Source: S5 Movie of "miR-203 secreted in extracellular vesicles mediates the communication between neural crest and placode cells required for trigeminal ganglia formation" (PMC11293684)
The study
The authors use chick embryos to ask how neural crest cells and ectodermal placode cells, which together build the trigeminal ganglion, communicate, and whether extracellular vesicles and a microRNA play a part.

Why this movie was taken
It is part of the live imaging of co-cultured explants. Neural crest and placode were electroporated separately in ovo at about stage HH9, dissected, placed side by side on fibronectin and cultured overnight until migrating cells met. Neural crest cells express pHluo-CD63 (yellow, pseudocoloured), a vesicle-protein reporter that is dark in acidic compartments and bright at neutral pH, as outside the cell. Placode cells express membrane RFP (magenta, pseudocoloured). Neither group received a microRNA manipulation. Single merged view, confocal (Zeiss LSM 980), 37°C. The printed clock runs from 0 to 30 min over 13 frames, so about 2.5 min apart if evenly spaced. No scale bar is visible in the frames seen.

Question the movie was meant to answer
How do the placode cells and their protrusions behave over time in relation to the yellow-labelled material from neural crest cells?

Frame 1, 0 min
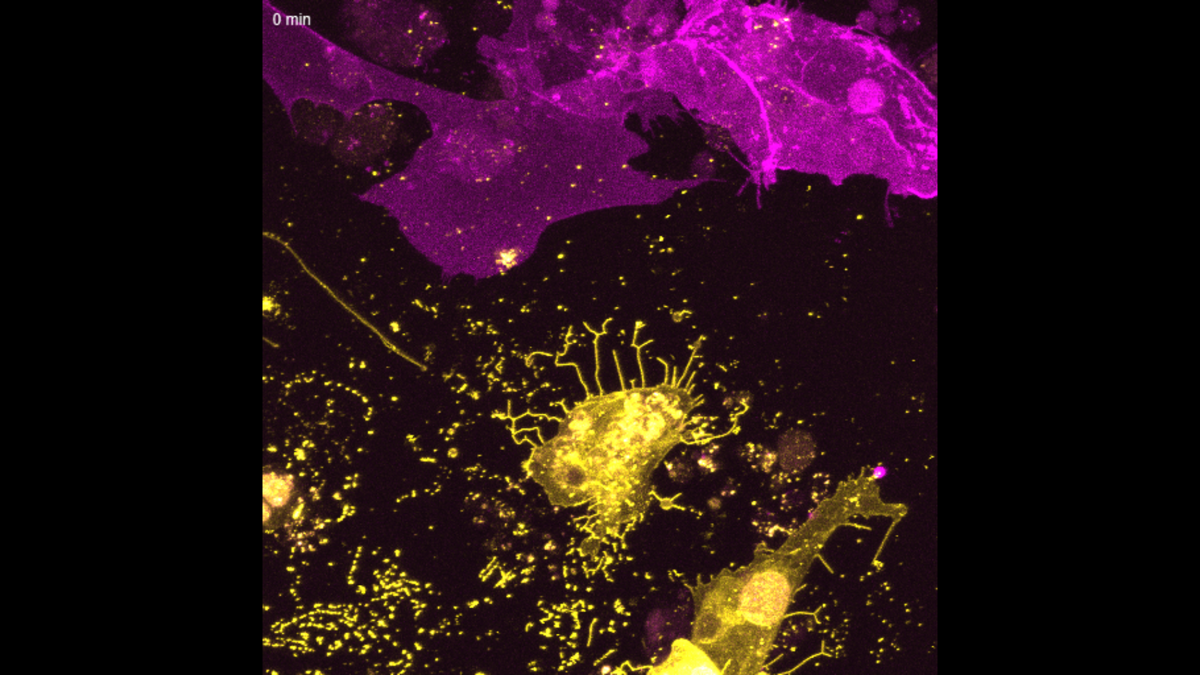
Neural crest cells and placode cells, the two sources of the trigeminal ganglion, face each other on fibronectin. Crest cells are migratory and mesenchymal; placode cells come from an epithelium. CD63 is a tetraspanin of late endosomes, extracellular vesicles and, to some extent, plasma membrane. pHluo-CD63 should therefore dim in acidic endosomes and shine once exposed at the surface or released, so the movie can ask whether placode cells reach, collect or ignore crest-derived material.

At the start, the placode cells lie spread as broad, thin sheets, with short membrane-RFP spikes on parts of their free margin. The central crest cell carries long, kinked, branching fibres around much of its edge, which are probably retraction fibres, though active filopodia could also be present. A second, long CD63-bearing process runs into the gap from a cell out of view. Around the crest cells, CD63 puncta litter the substrate in strings and arcs, suggesting membrane and vesicles left along former cell edges; puncta alone cannot separate exosomes from migrasomes or broken fibres. The bright bodies inside the crest cell may be poorly acidified compartments or autofluorescent yolk.

The central crest cell and the placode front are separated by a gap nearly as wide as the crest cell, but puncta already lie across it and over the placode cells, including a large cluster near one leading margin. Whether these sit on, under or inside the placode cells is unresolved.

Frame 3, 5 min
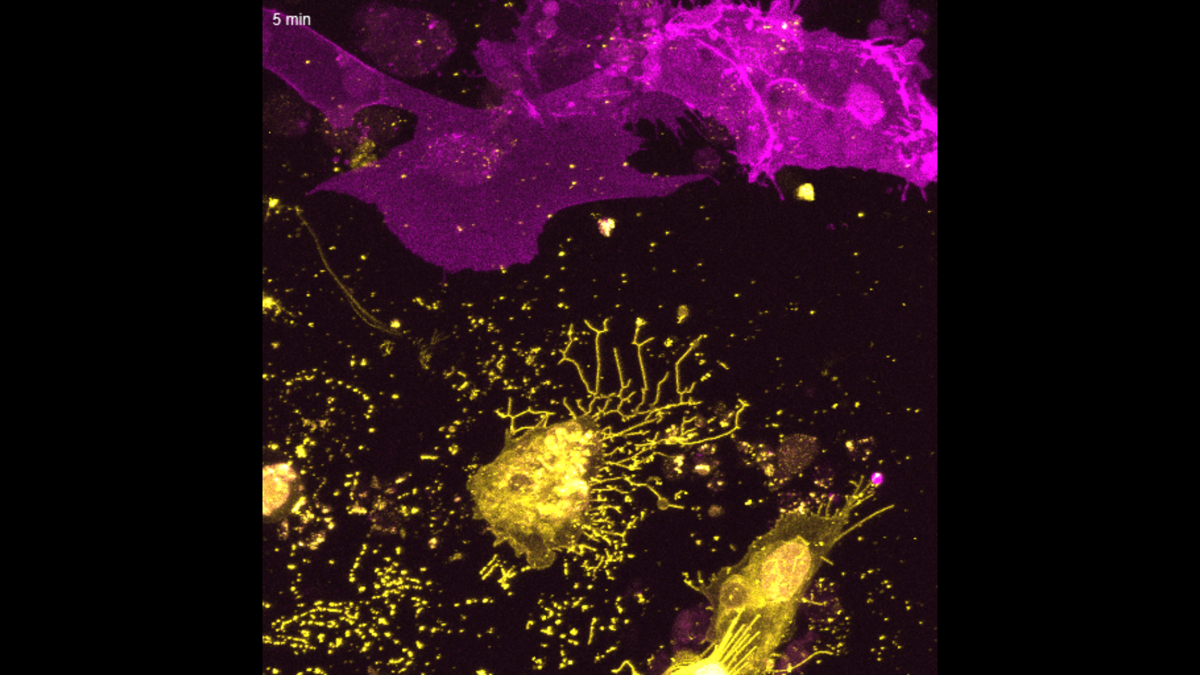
The central crest cell is migrating mainly sideways along the placode front, with a smaller shift away from it, and paying out retraction fibres behind it, most rapidly in the second half of this interval. Its centre moves about a third of a cell width sideways, and the gap to placode barely changes. The outer tips and kinks of its fibres stay put while their inner parts lengthen and new branches appear where the cell body lay, so most are adhesive tethers, not filopodia reaching for placode. Membrane CD63 is therefore being laid onto fibronectin as a trail. A small swelling at a fibre junction holds its place and could be a migrasome, though its shape alone does not prove that.

The neighbouring crest cell withdraws its long tip, also leaving fine fibres, so crest edges are remodelling generally.

The placode sheet extends a pointed corner sideways but barely advances into the gap. The large cluster at its margin has come free by 2 min, so it was loosely attached rather than internalised. Its core keeps signal from both channels once clear of the sheet, unlike the free CD63 clusters, so it is probably mixed or autofluorescent debris. Smaller puncta still overlie the sheet, with uptake unresolved.

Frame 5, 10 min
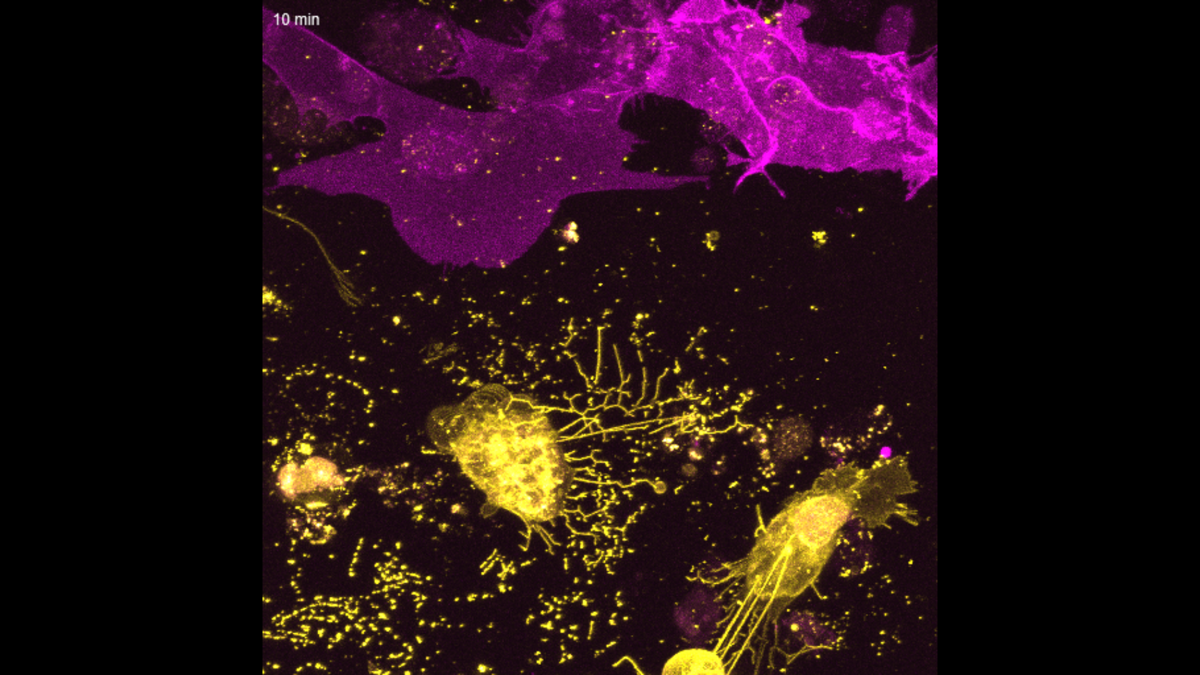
The central crest cell keeps migrating sideways and now edges toward the placode front, narrowing the gap by nearly a fifth, while its abandoned retraction fibres begin to break up. It spreads rounded, ridged lobes on its side away from the fibres, probably new lamellipodia. The outermost branches, intact until about 7 min, are by 10 min partly rows and clusters of CD63 puncta along their former paths. This shows directly that fibre fragmentation makes some of the substrate litter; exosome release is not needed to explain it all. Inner fibres remain continuous, and the migrasome-like swelling stays attached to one.

The neighbouring crest cell reverses its earlier tip withdrawal, fanning out a broad lamella while straight, probably taut fibres lengthen between it and a rounded cell behind. The long CD63 process from the cell out of view shortens, its tip frayed into several strands.

The placode sheet again spreads sideways rather than into the gap, while a neighbouring placode cell extends a forked protrusion. A CD63 patch beside the spreading corner is gone by 7 min. Similar clusters come and go between frames in the cell-free gap, so displacement is likelier than uptake followed by acid quenching.

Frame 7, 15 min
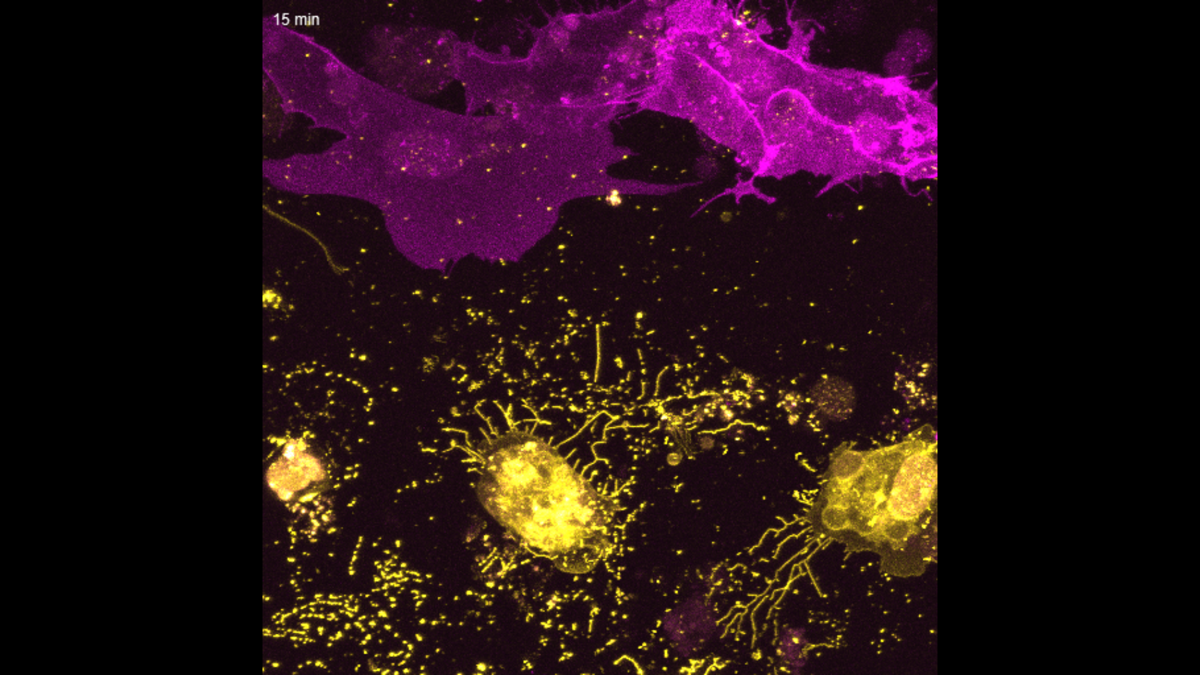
The central crest cell reverses polarity: it gives up the lobes it had just spread, pushes a lamella out on the side where its retraction fibres lay, and moves back over part of that field, ending farther from placode. Its former front now trails fresh retraction fibres, so those lobes were a short-lived front. Older fibres keep fragmenting, and the migrasome-like swelling loses its fibre but persists as a slightly displaced ring.

The straight fibres of the neighbouring crest cell collapse into kinked tangles by about 12 min, as the rounded cell leaves view. This supports the guess that they were under tension. That crest cell then migrates off fast, sideways and partly toward the placode side, leaving branched fibres.

The placode sheet still barely enters the gap, but its nucleus has slid more than half its own width sideways since the start. About a dozen CD63 puncta over the sheet have not moved with it, so these are held on the substrate, probably beneath the cell, rather than carried inside. Next to it, the forked protrusion becomes a short, many-pointed tuft with one long, thin extension. A loose cluster reaches the sheet's narrow process after 12 min, but with no protrusion seen gripping it, drift is as likely as capture.

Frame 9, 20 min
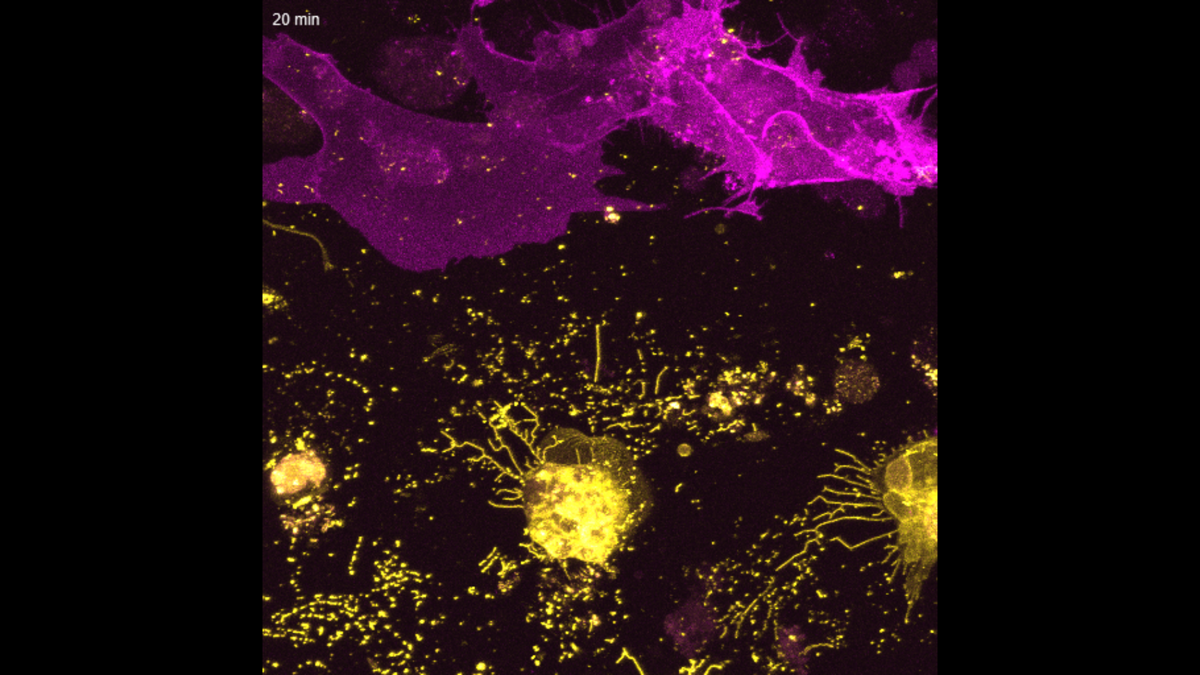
The central crest cell repolarises again, spreading a thin, CD63-poor lamella toward the placode side and the neighbouring crest cell. The lamella begins as lobes by 17 min and becomes a continuous fan by 20 min, while the opposite small lobe is withdrawn. It brings no net approach: the body shifts toward the neighbour and the gap to placode widens to more than a cell width. Fibre pieces remain visible within the lamella's outline, so it has probably crawled over or under its old trail; they still fluoresce and show no evidence of uptake into acidic compartments. Fibres on the trailing side lengthen, then some tangle at their tips, probably as tension drops.

The neighbouring crest cell moves away and its outer fibres break into CD63 rows, repeating fragmentation in a second cell. The free migrasome-like ring persists.

The placode sheet broadens one shoulder with little net advance, and its narrow process shortens and swings toward the gap. The loose cluster moves with that process, now favouring attachment over drift, though a nearby faint body shifts similarly. In the adjacent placode cell, puncta framed by an arched membrane border move with that border toward the free margin. These travel with the cell and could be internal vesicles or yolk. The tuft reorganises, and the margin beside it straightens, perhaps under tension.

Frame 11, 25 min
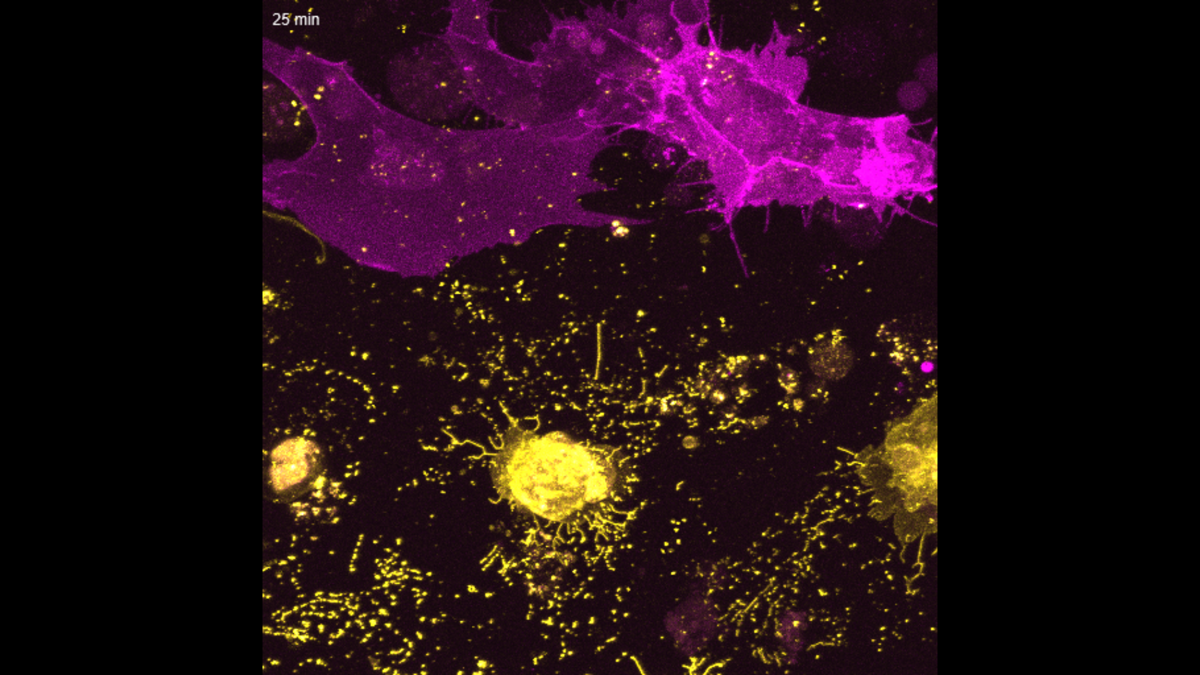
The central crest cell abandons its thin lamella and repolarises once more, toward its older retraction fibres. The fan is mostly gone by 22 min. By 25 min the body is compact, with a small lamella among the old fibres and a fringe of short, branched fibres on the opposite side. Such brief fronts suggest unstable polarity rather than steady attraction to, or repulsion from, placode. The old fibres shorten or disappear at its edge; overrunning and reabsorption are both possible.

The neighbouring crest cell retreats until about 22 min, then spreads ruffled lobes back over its fibre field.

The placode sheet spreads over a CD63 punctum in its path: the margin reaches it at 22 min and covers it by 25 min, yet the punctum neither moves nor dims. The cell is crossing crest material stuck to the substrate, with no sign of uptake into an acidic compartment. Its margin also comes up against the shortened tip of the long CD63 process. The loose cluster again shifts with the sheet's narrow process, strengthening attachment over drift.

The placode cell beside the sheet collapses its tuft into a few spikes by 22 min, then extends a long, straight filopodium into the gap while its margin advances slightly and sprouts short spikes. No CD63 capture is visible at the tip.

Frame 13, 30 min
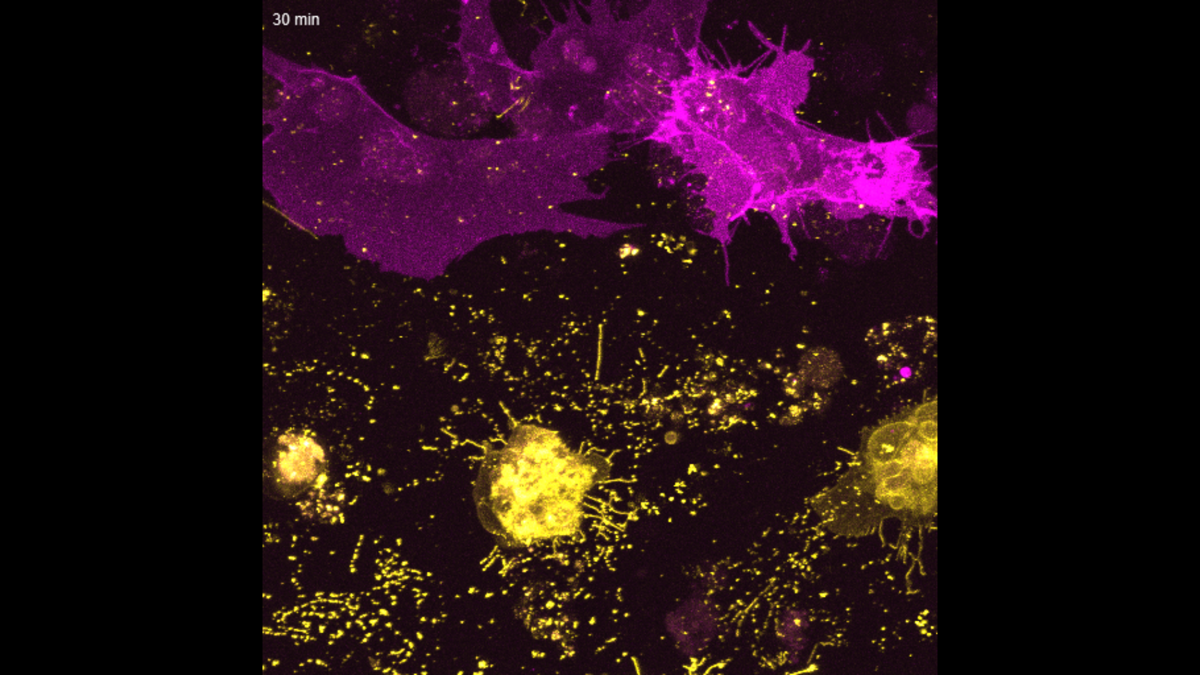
The placode front reshapes its protrusions, and CD63 material now coincides with them at several points. At 27 min a small CD63 cluster lies at the base of the first filopodium and a brighter punctum at its tip. The study's 3D view of a protrusion with matching surroundings (S6 Movie) keeps the basal cluster on the shaft as it turns but separates the tip punctum in depth, so tip contact is probably only apparent. Its caption calls puncta in the protrusion internalised; this merged view cannot tell inside from surface. The first filopodium shortens by 27 min, and by 30 min its tip moves forward largely because the cell corner advances. The second becomes a broader, beaded process. The thin margin between them withdraws to a concave edge bordered by a probably tense membrane cord. New CD63 puncta lie along that edge at 30 min, where settling from the medium is as possible as collection.

The loose cluster leaves the sheet's process by 27 min while the process holds position, so its attachment was weak. The sheet closes most of a hole at its far side, and its margin overlaps the long CD63 process, a likely crest-placode membrane contact.

The central crest cell shifts its lamella from the placode-distal side to the side opposite its lengthening fibres, again showing unstable polarity. Its neighbour spreads a CD63-poor lamella over its own trail.

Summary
Migrating crest cells adhere to fibronectin, and as their edges retract they leave CD63-bearing membrane behind as branched retraction fibres. These break into puncta, which helps explain the litter already present at 0 min. Vesicles made by fibre breakage are known elsewhere as retractosomes (PMC12408842), and chick crest also leaves exosome trails and migrasomes (PMC9270958). The central crest cell moves mainly sideways along the placode front until 10 min, drawing out fibres whose tips stay anchored. The outer branches are fragmenting by 10 min, and much of the network is puncta by 25 min. The neighbouring crest cell repeats this, leaving branched fibres at 15 min that are mostly rows of puncta by 25 min. Meanwhile the central cell repolarises repeatedly, around 15, 20, 25 and 30 min, and loses about a third of its spread area. Its gap to placode narrows by 10 min, widens by 20 min and ends slightly wider than it began, with no steady course.

The placode cells spread, close a hole at the sheet's far side and remodel spikes and filopodia, but barely cross the gap. A long filopodium reaches into the gap by 25 min, joined by a second, beaded process by 30 min. The visible crest and placode cell bodies stay apart, so crest membrane reaches the space between them without body contact.

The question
The movie answers this partly. Placode protrusions are dynamic and enter ground carrying CD63 material: a forked protrusion at 10 min, a tuft at 15 min, long filopodia at 25 and 30 min. About a dozen puncta over the sheet stay fixed to the substrate while its nucleus slides about a nuclear width sideways, and one is overrun at 22–25 min without moving or dimming. Much of the overlap is therefore placode spreading over deposited crest material, not uptake. Other puncta, near nuclei, travel with the placode cells; they could be internal vesicles or yolk. A loose cluster of mixed signal stays near the sheet's process from 15 to 25 min, then parts from it, so contact was weak. The best candidate for uptake is the CD63 cluster at the filopodium base at 27 min, which a 3D view of what appears to be the same protrusion (S6 Movie) places on the shaft and captions as internalised; the punctum at the tip is separate in depth. The timelapse itself does not show capture or directed collection. In cancer cells, uptake took a median of 6 min after filopodial contact and acidification a further 7 min (PMC7190671), so cargo could darken within a few frames.

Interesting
1. Neighbouring retraction fibres differ in lifetime. One straight fibre persists from 10 to 30 min while branches around it become puncta. Adhesion, tension or membrane composition may set stability. The difference is clear; the cause is a guess. Imaging integrin and actin while cutting single fibres by laser would test it.

2. A swelling on a fibre outlives it as a ring-shaped body. Once freed, it drifts several of its own diameters toward placode by 30 min while nearby puncta stay fixed. It could be a migrasome, with moderate confidence, and loose enough to travel. Tspan4 labelling, electron microscopy and tests of whether it holds vesicles or is taken up by placode would help.

3. A long CD63-bearing process from a cell out of view shortens from 0 to 30 min, with a frayed tip at 5–10 min. The placode sheet comes up against it by 25 min and overlaps it at 27–30 min. It may be a retracting crest protrusion that offers direct membrane contact. Shortening and overlap are clear; contact is likely but unproven. A wider field, z-stacks and a contact reporter would test it.

